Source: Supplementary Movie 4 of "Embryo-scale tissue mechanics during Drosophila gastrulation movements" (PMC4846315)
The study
The authors image whole living Drosophila embryos by multiview light-sheet microscopy (MuVi-SPIM) during early gastrulation, when the ventral furrow forms, and ask how cells in different parts of the embryo behave. They also use mutants, laser immobilization of tissue and a computational model.

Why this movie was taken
It is part of the basic description of the unmanipulated embryo (apparently wild type; the caption does not give the genotype). Membranes are labelled with Gap43::mCherry (grey). The single panel is a cropped cross-section, taken at half embryo length from the fused 3D stack, with the ventral side apparently at the bottom. The blue dot is the point tracked by hand in Fiji, the apex of the furrow; the cyan line appears to be its path so far. The printed clock runs from -10.4 to 17.55 min, about 20 s per frame. Time 0 is when ventral cells have reduced their apical surface by 20% on average. No scale bar is shown.

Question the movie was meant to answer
How does the position of the tracked apex change over time, and how does its speed vary?

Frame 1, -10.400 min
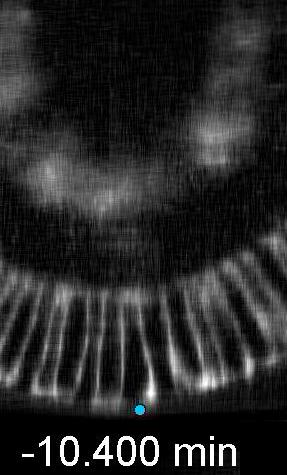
The ventral wall of the embryo is a single layer of tall columnar cells still being built, with apices facing outward toward the vitelline membrane and basal ends facing the yolk. Gap43::mCherry, anchored to the plasma membrane, outlines their long lateral sides; the diffuse interior haze is probably scattered or yolk-associated signal.

From other work, Twist and Snail specify the ventral cells as mesoderm, and Fog and T48 signalling through RhoGEF2 and Rho1 drives pulses of apical actomyosin contraction. Adherens junctions link these contractions across the sheet. Because cytoplasm is nearly incompressible, narrowing apices make the cells lengthen and then, as they shorten and widen basally, the sheet folds inward. Lateral ectoderm moves ventrally as the mesoderm internalizes. Tracking the apex of the future furrow asks when this shape change becomes inward movement, and whether it proceeds steadily or in phases of different speed.

Ten minutes before the reference constriction, the epithelium is still convex and unfurrowed: the tracked point sits on the outer surface, and cells on either side have similar heights and fairly broad apices. The lateral membranes reach about two-thirds of the way from the surface to the yolk-associated signal and brighten along a fairly even basal boundary, probably the furrow canals. The dark gap beyond it is probably cytoplasm not yet enclosed, so cellularization appears well advanced but unfinished; basal closure cannot be resolved here.

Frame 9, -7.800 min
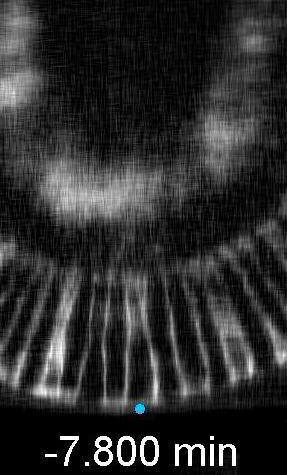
The ventral cells are lengthening basally while their apices stay in place. Over 2.6 minutes the lateral membranes reach roughly 15% deeper toward the yolk, and the basal boundary shifts inward by a similar amount in the flanking cells. The tracked apex does not move, and the outer surface stays convex.

The advance is steady and shared across the sheet, without consistent apical narrowing, so the likeliest cause is late cellularization: membrane delivered by exocytosis lets the furrow canals keep advancing yolkward. Early apical-constriction-driven lengthening cannot be excluded, but it should be strongest near the midline and come with shrinking apices.

The basal boundary also looks less sharp and bright, which could reflect reorganization at the furrow front or simply poorer signal at depth. The hazy patches within some cells are probably membranes cut obliquely. The apex trace is therefore still a near-stationary baseline: cell height is changing without tissue folding.

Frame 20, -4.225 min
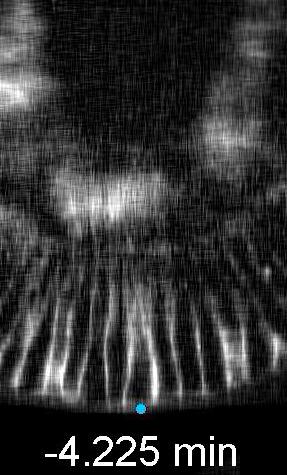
The ventral cells are still lengthening toward the yolk, while their apices hold position and no furrow has started. The faint basal boundary advances at about the same pace as before until roughly -5 min, adding another tenth or so to cell height, again in flanking as well as midline cells. Membranes and haze then fill much of the dark gap between the epithelium and the yolk-associated signal. This steady, sheet-wide advance fits late cellularization. Once it merges with the haze, the deepest membrane is too dim to judge basal closure, and part of this dimming may be light scattering through taller cells.

Across the ventral patch, the apical ends of the lateral membranes have drawn together by perhaps 5%, unevenly from cell to cell. That is close to measurement error, but could reflect the first weak actomyosin contractions, since time 0 is defined by a 20% loss of apical area. The tracked apex has still not moved inward, so any early contraction is not yet bending the sheet.

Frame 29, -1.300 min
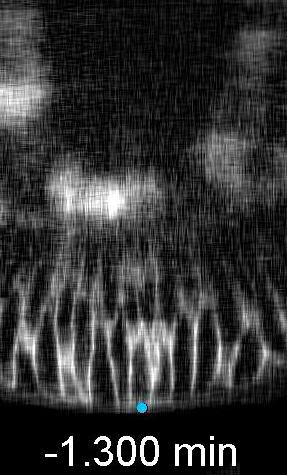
The ventral cells are now probably starting to constrict apically, but the sheet has not yet bent. Membranes on both sides of the midline, which barely shifted before about -4 min, then move steadily toward it, first on one side and then on both, narrowing the patch between them by roughly a sixth. This convergence supports the hint of early contraction in the last note and approaches the 20% loss of apical area that defines time 0. Myosin is not labelled, so actomyosin pulling through adherens junctions is inferred from other work.

The tracked apex stays put and the outer surface remains convex, so the contraction is so far spent on drawing cells together and reshaping them.

The cells are also losing their parallel, columnar outlines: lateral membranes bow, and some meet in arches partway down the layer. Because membranes continue basal to these arches, the cells are probably leaning or bulging through the section rather than shortening. Basal closure remains unresolved.

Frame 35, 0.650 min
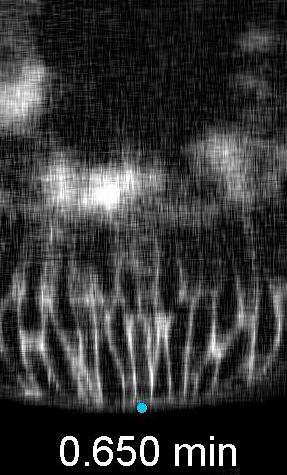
The ventral cells are now clearly constricting apically and turning from columns into wedges, although the sheet has not folded. The apical ends of membranes on both sides close steadily on the midline, narrowing the central patch by nearly another fifth. Halfway down the same membranes, spacing changes much less, so the shortening is concentrated apically, as expected if actomyosin is pulling through adherens junctions. Continued cellularization alone would not explain this difference. The clock has passed the 20% area reference, which agrees, though width in one section is not area.

Flanking cells lean strongly, their apices drawn toward the midline while their deeper parts lag or shift slightly outward. Their apices are probably being pulled by their contracting neighbours, so tension seems to be spreading across the sheet.

The tracked apex remains stationary and the outer surface convex. Contraction therefore precedes inward movement, probably because the cells are still accommodating it by changing shape.

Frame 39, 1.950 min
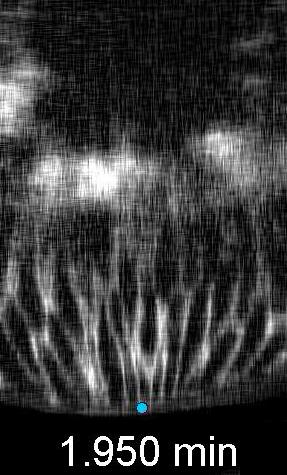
The ventral cells keep constricting apically and pushing their bulk toward the yolk, still without folding. Apical membrane ends on both sides of the midline converge steadily, narrowing the central patch by roughly another fifth, while spacing halfway down hardly changes. Beside the midline, two membranes joined near the apex spread apart more basally around a widening dark cell body. This is probably a bottle-shaped cell whose squeezed-out apical cytoplasm has moved basally, though a neighbour leaning into the section would look similar.

Flanking cells lean further, so the epithelium now fans out from the midline, consistent with their apices being towed by contracting neighbours.

The hazy yolk-associated signal also shifts gradually inward. Lengthening cells may be displacing the yolk; in other work, constriction drives cytoplasm basally this way. Yolk flow or residual cellularization could contribute, and the basal ends are too dim to decide.

The tracked apex remains stationary and the surface convex, so roughly two minutes past the reference, constriction still feeds cell shape change rather than inward movement.

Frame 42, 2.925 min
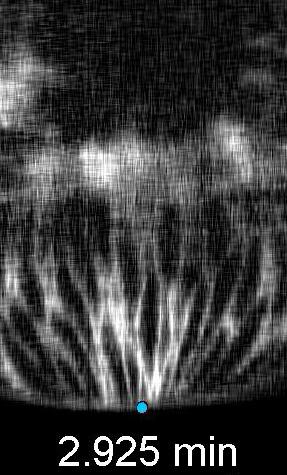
The ventral cells keep constricting, and their apices are now bunching at the midline. Next to the tracked point, the lateral membranes of several cells have gathered into one bright, tight cluster. The membranes flanking it close in steadily, by perhaps another fifth to a quarter on the clearer side, while the cell bodies stay splayed more basally, so the wedge shape sharpens.

The dark cell beside the midline now reaches further basally, but the fork at its apical end has moved toward the surface. That weakens my bottle-neck reading: the fork may partly be neighbours shifting through the section.

Dark profiles open up nearer the yolk and the hazy yolk-associated signal moves further inward, which supports cytoplasm, perhaps with nuclei, being displaced basally. Neither is labelled.

The tracked apex still hardly moves. The outer surface may be flattening slightly on one side, but there is no indentation, so bending still lags behind constriction.

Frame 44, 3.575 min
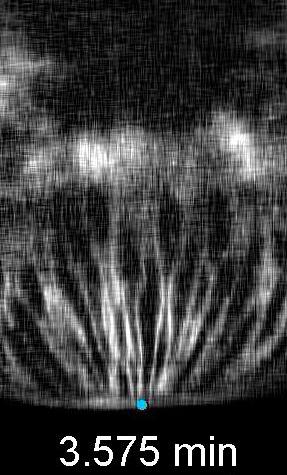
The ventral cells are still constricting, and the sheet may be giving its first sign of inward movement. The tracked apex holds through about 3.25 min, then shifts slightly yolkward, while the membrane ends beside it stop short of a thin hazy band at the outer surface. This could be the earliest dimple, with the haze coming from neighbouring apices still at the surface. But the shift is about as small as manual tracking error, so it needs later frames to confirm it.

Apical convergence continues modestly on one side of the midline and is unclear on the other. The tight cluster from the last note has separated into distinct membranes, and the dark cell's narrow neck now runs almost to the tracked point. This partly restores the bottle-shaped reading, although movement through the section could also open the fork.

The dark profiles near the yolk and the edge of the hazy signal shift further inward. The cells are therefore probably still lengthening as cytoplasm moves basally, so constriction continues to feed shape change more than folding.

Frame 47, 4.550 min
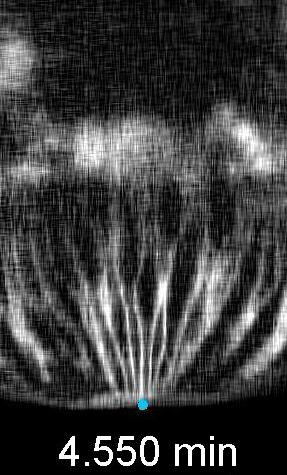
The midline cells are still constricting, now developing longer narrow necks, while the sheet stays unfolded. The two membranes bounding the dark cell beside the tracked point close in steadily, narrowing its neck by roughly a third a short way in from the surface, while its body further basally stays about as wide. Because both membranes remain traceable as this happens, the bottle-shaped reading is strengthened, although drift through the section is still possible. Cytoplasm squeezed from the neck has probably moved basally.

Neighbouring lateral membranes now converge on almost the same spot, and cells further out keep a strong slant toward it, consistent with apical tension passing through junctions. The inner edge of the yolk-associated signal shifts slightly further inward, so basal displacement probably continues.

The tracked apex makes no further inward progress, but it does not return either: it keeps the tiny shift it made at about 3.6 min, less than 2% of its eventual path, and the outer surface at the midline has shifted by about as much. The convex surface is therefore probably flattening slightly under apical tension, without a dimple. Four and a half minutes past the reference, constriction is still reshaping cells rather than visibly internalizing them.

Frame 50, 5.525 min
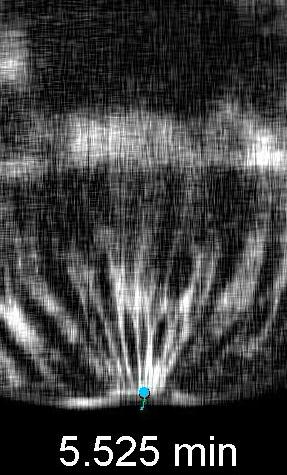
The midline apices are now starting to move inward, turning constriction into the first shallow furrow. The tracked apex shifts yolkward in the same direction at every step, with the largest step first and smaller ones after, so this is sustained movement, unlike the tiny shift near 3.5 min. The surface beside it stays further out and now curves up toward the apex, forming a slight dimple.

Lateral membranes remain packed into a tight fan behind the tracked point. They brighten sharply at the apex as movement begins, then resolve again into separate strands, so the peak may be transient crowding or membranes shifting through the section. The dark bottle-shaped cell can no longer be followed confidently.

Flanking cells still slant toward the midline, so they are probably being drawn along through junctions. The yolk-associated signal retreats slightly further inward, suggesting continued basal displacement. Because the basal ends are unresolved, I cannot tell whether the midline cells have begun shortening, which in other work accompanies faster invagination.

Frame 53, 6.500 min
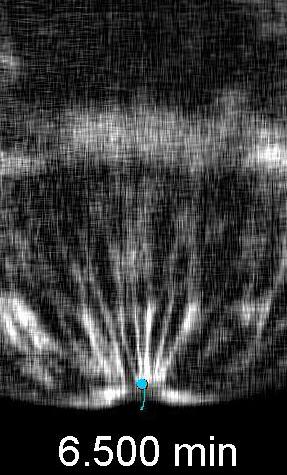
The midline cells keep moving inward, and the shallow dimple becomes a recognizable furrow. The tracked apex advances yolkward at every step, slowly and without clear acceleration, while the surface on both sides stays near its original level, leaving a narrow notch with two shoulders. This confirms that the onset seen in the last note was real.

Gap43::mCherry brightens along both shoulders, and the bright surface extends toward the notch, especially on one side. Flanking apices are probably being drawn toward the rim by their constricting neighbours, with their membranes crowding or turning relative to the section; more reporter per membrane is not needed to explain this.

The lateral membranes still fan out tightly from the apex, so the cells remain wedge-shaped. The yolk-associated signal retreats about as far as the apex advances, so the space between them hardly changes. The midline cells have therefore probably not begun to shorten: they are moving inward at nearly full height, displacing yolk ahead of them, although their basal ends remain unresolved.

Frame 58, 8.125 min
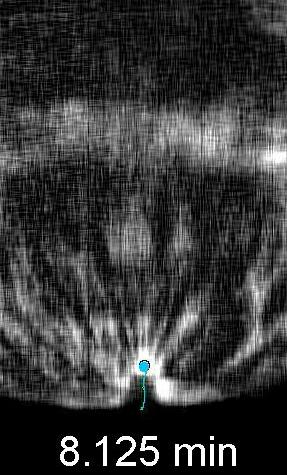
The midline cells are internalizing faster, deepening the notch into a narrow, steep-walled furrow. The tracked apex barely moves until 6.825 min, then advances yolkward in two or three large steps before slowing sharply at the end; its total inward travel grows by roughly two-thirds.

Flanking cells are being drawn into the rim: their slanted membranes shift toward the midline, and bright surface signal on both shoulders now turns inward along the notch. Contracting neighbours probably pull their apices through junctions, though inward push from lateral tissue could contribute.

Lateral membranes behind the apex merge into a compact bright cluster, which fits tighter apical packing. The yolk-associated band keeps retreating, but only about half as far as the apex advances, so the space between them shrinks by about a twentieth. Midline cells may be starting to shorten, but their basal ends remain unresolved. Two hazy patches persist between apex and yolk and drift slightly yolkward; they may be membranes cut obliquely within displaced cell bodies, but their identity is uncertain.

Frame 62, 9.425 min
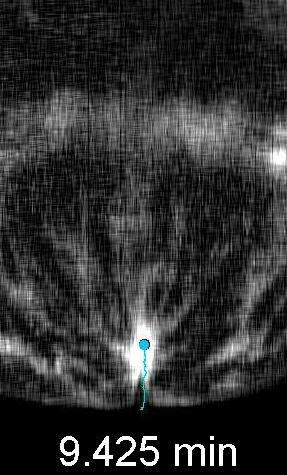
The midline cells are internalizing faster, and the furrow is closing from a notch into a deep slit. The tracked apex advances yolkward at every step; the first step is smallest and the last largest, adding just over half to its total travel.

The bright Gap43::mCherry on the shoulders passes into the furrow walls, which draw together until they nearly touch behind the apex. Flanking apices are therefore probably turning over the rim and becoming furrow lining. Their membranes slant more obliquely toward the midline, as expected if internalizing neighbours pull them, though an inward push from lateral ectoderm would look similar.

The yolk-associated band retreats only slightly, so the space between it and the apex shrinks by nearly a tenth. This strengthens the case for midline cell shortening, which in other work accompanies rapid invagination after a lengthening phase (PMC8896829), but basal ends remain unresolved. The two hazy patches fade, leaving their identity open.

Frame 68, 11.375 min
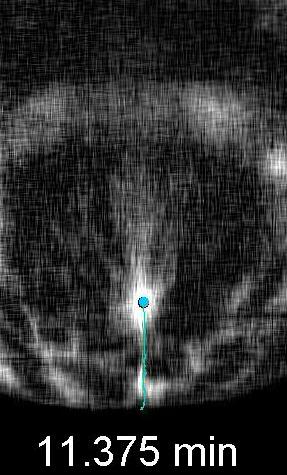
The midline cells have gone deep inside and the furrow is becoming a narrow, nearly closed slit. The tracked apex moves yolkward throughout, adding about two-thirds to its total travel; it averages faster than in the last interval, but its steps shrink unevenly by nearly half toward the end. Whether this is a lasting slowdown or a brief pause cannot be told yet.

The compact apical cluster leaves the surface, and from about 10.7 min a second bright Gap43::mCherry spot grows at the furrow mouth. The lips are probably meeting there as lateral cells arrive from both sides, though fusion or sealing cannot be judged. Flanking membranes curve, running shallowly near the surface and steeply deeper down, and one joined to the cluster travels inward with it before fading, consistent with flanking cells being carried into the fold.

The fan behind the apex becomes a narrow, hazy plume. The yolk-associated band bows inward and dims centrally, but the apex advances faster, shrinking the space between them by about a sixth. This fits midline cell shortening while the mesoderm displaces yolk; basal ends remain unresolved.

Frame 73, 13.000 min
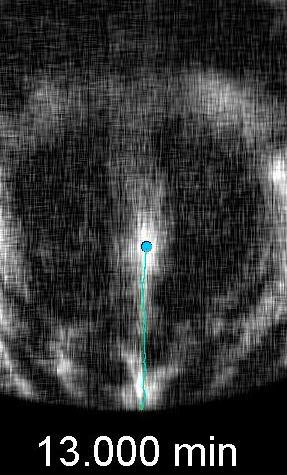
The midline cells internalize faster again, carrying the furrow apex deep into the yolk region. The tracked apex adds about half to its total travel; its steps are smallest around 12.0 min, then more than double by the end, so the slowing at the end of the last interval was only brief.

The hazy plume ahead of the apex shortens by roughly a quarter to a third, because the apex advances much further than the plume's dim yolkward end. The space between apex and yolk-associated band shrinks by about a quarter too. This is good support for midline cells shortening and probably widening basally, although true basal ends remain unresolved and signal loss at depth could contribute.

Behind the apex, a thin streak of Gap43::mCherry now reaches toward the furrow mouth, probably the closely apposed walls of the infolded mesoderm. The mouth brightens, and membranes fork from it to either side, consistent with lateral cells meeting and crowding at the ventral midline. In other work the surrounding ectoderm comes under compression and may help this phase (PMC9081377); forces cannot be separated here.

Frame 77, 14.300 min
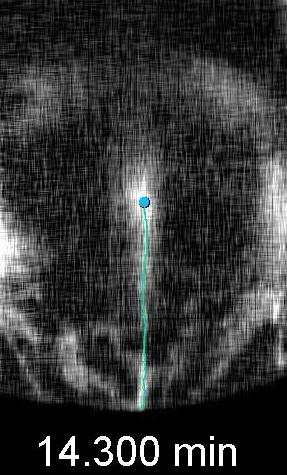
The mesodermal cells keep internalizing at a steady pace, with no further acceleration. The tracked apex advances in nearly equal steps, adding just over a quarter to its total travel at about the average speed of the last interval, so the renewed speed-up has become sustained movement.

The yolkward end of the hazy plume ahead of the apex now moves inward as well, but only part as far as the apex, so the plume shortens by another fifth to a quarter. Midline cell shortening therefore probably continues while the infolded mesoderm also moves as a unit, although the basal ends remain unresolved.

The furrow mouth stays bright until about 14.0 min, then narrows and dims to a thin line as its forked membranes fade. The lips are probably more tightly apposed, with crowded membrane drawn inward or turned relative to the section; sealing cannot be judged. On one side, a flanking membrane extends into a curve that runs along the surface toward the mouth, then bends inward.

Bright signal also builds up deep to the flanking ectoderm on both sides of the fold, separate from the fading yolk-associated arc ahead of the mesoderm. It probably marks basal membrane or yolk border carried ventrally as lateral cells converge, which fits their inward push helping to sustain the apex's speed, but force is not measured.

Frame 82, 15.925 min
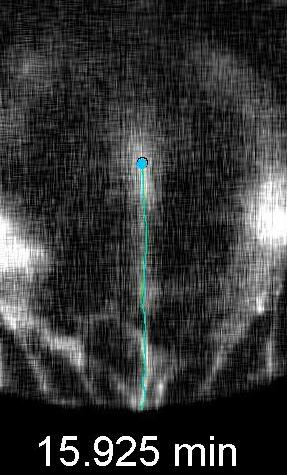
The mesodermal cells are still internalizing, but more slowly, as the fold nears its full depth. The tracked apex adds just under a fifth to its total travel, at an average speed roughly 30% below the last interval. Its steps shorten after the first, recover partly near 15.6 min, and the last is very small, so a lasting stop is not yet shown.

The compact Gap43::mCherry cluster at the apex dims into a diffuse streak. The constricted apices may be loosening their packing, but scattering through deeper tissue would also weaken the signal. The plume ahead dims too, so continued cell shortening cannot be judged.

The furrow mouth stays narrow and much dimmer than before 14.0 min, fluctuating without a lasting change, while a short fork appears beside the midline. Lateral cells probably keep arriving and rearranging there. The flanking curved membrane becomes a straighter, oblique band, perhaps the basal boundary of ectoderm stretching toward the midline. This band leads into the bright patches deep to the flanking ectoderm, which grow further and reach closer to the fold as the lateral tissue is probably carried ventrally.

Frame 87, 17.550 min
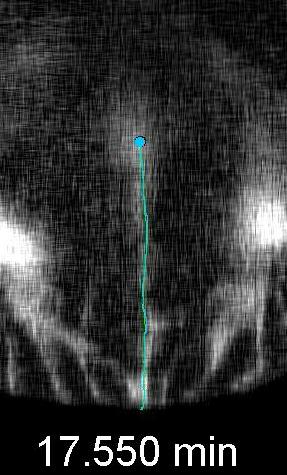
The mesodermal cells have nearly finished moving inward, and the fold is settling close to its full depth. The tracked apex takes two sizeable steps until about 16.6 min, almost stops until 17.2 min, then makes one small advance. It adds only about 9% to its total travel, at roughly half the last interval's average speed. The full trace thus shows a stationary phase while cells constrict, slow indentation, uneven acceleration, then deceleration. Exhausted cell shortening, or resistance from yolk and packed mesoderm, could explain the slowing; the trace cannot separate them.

The apex signal spreads into a faint haze, so its endpoint is less certain. Gap43::mCherry stays concentrated at the furrow mouth, where the ectodermal edges probably remain pressed together.

Flanking ectodermal cells still lean toward the midline. Their supposed basal band thins on one side, and a short membrane spur appears near it, then fades, perhaps a cell border passing through the section. In other work, mesoderm later loses epithelial order and spreads; neither is shown here.

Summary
Ventral mesodermal cells internalize by first changing shape, then folding the sheet they belong to. From -10.4 to about -4 min they lengthened yolkward at a steady pace with their apices still, probably finishing cellularization. Apical membrane ends converged from about -4 min, and by 0.65 min the cells were becoming wedges while flanking cells leaned toward the midline. In other work, actomyosin coupled through adherens junctions drives this; myosin is not labelled here.

The surface stayed unfolded until about 5 min, apart from a slight flattening, as membranes gathered into a tight fan and cytoplasm probably moved basally. A shallow dimple at 5.5 min deepened into a narrow slit by 9.4 min. By 11.4 min the constricted apices lay deep inside, and lateral cells were probably meeting at the furrow mouth. The space between apex and yolk signal, a rough guide to cell height, grew by about a fifth from -1.3 to 4.55 min, held until 6.5 min, then shrank by about a quarter by 11.4 min and more than half by 14.3 min. This fits lengthening followed by shortening, although basal ends were never resolved. The fold slowed after about 14.3 min and was nearly settled at 17.55 min.

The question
The movie answers clearly for this embryo, in relative terms. The apex stays almost stationary from -10.4 through 4.55 min, although constriction is plain by 0.65 min. At 5.525 min it has made only about 6% of its final travel; it reaches about 40% at 11.375 min and just over three-quarters at 14.3 min. Average speed therefore rises about threefold from onset, peaks around 12-14.3 min, then falls by more than half by 17.55 min. Brief slowing near 6.8, 8.1 and 11-12 min makes the acceleration uneven.

Without a scale bar, absolute speeds are unavailable; compared with a whole cross-section of apparently the same embryo, the final depth is just over a third of the embryo's diameter. Hand tracking limits single steps, and the late apex is hazy. The trace does not identify the forces.

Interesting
First, folding begins about five minutes after the 20% reference and nearly nine after the first apical convergence. Constriction may have to pass a threshold, or flanking cells may stretch first. In other work a long lengthening phase with apices near the surface precedes rapid internalization (PMC8896829). I am confident of the lag, not its cause. Image myosin with segmented 3D cell shapes, and change flanking stiffness by laser ablation or immobilization.

Second, speed rises again after 12.0 min, once the lips appear to meet; a surface view of apparently the same embryo shows the opening at mid-length already reduced to a seam. A second drive, such as cell shortening or compression from the lateral ectoderm (PMC9081377), could take over. Confidence is low to moderate: this is one hand-tracked embryo. Track several automatically, resolve basal ends, and block lateral movement only after the slit forms.

Third, two deep signals behave differently. The central yolk-associated band begins to retreat at about time 0, well before the apex moves, then arches ahead of the mesoderm and fades. Separate bright patches build up from about 12.7 min deep to the flanking ectoderm on both sides. Whole cross-sections show such patches already on the flanks and moving ventrally, so they are probably carried into view rather than formed from the central band. They may be basal membrane or yolk border moving with the lateral tissue; identity is uncertain, and scattering could dim the centre. Label yolk membrane and track yolk granules, comparing with *twist snail* mutants.

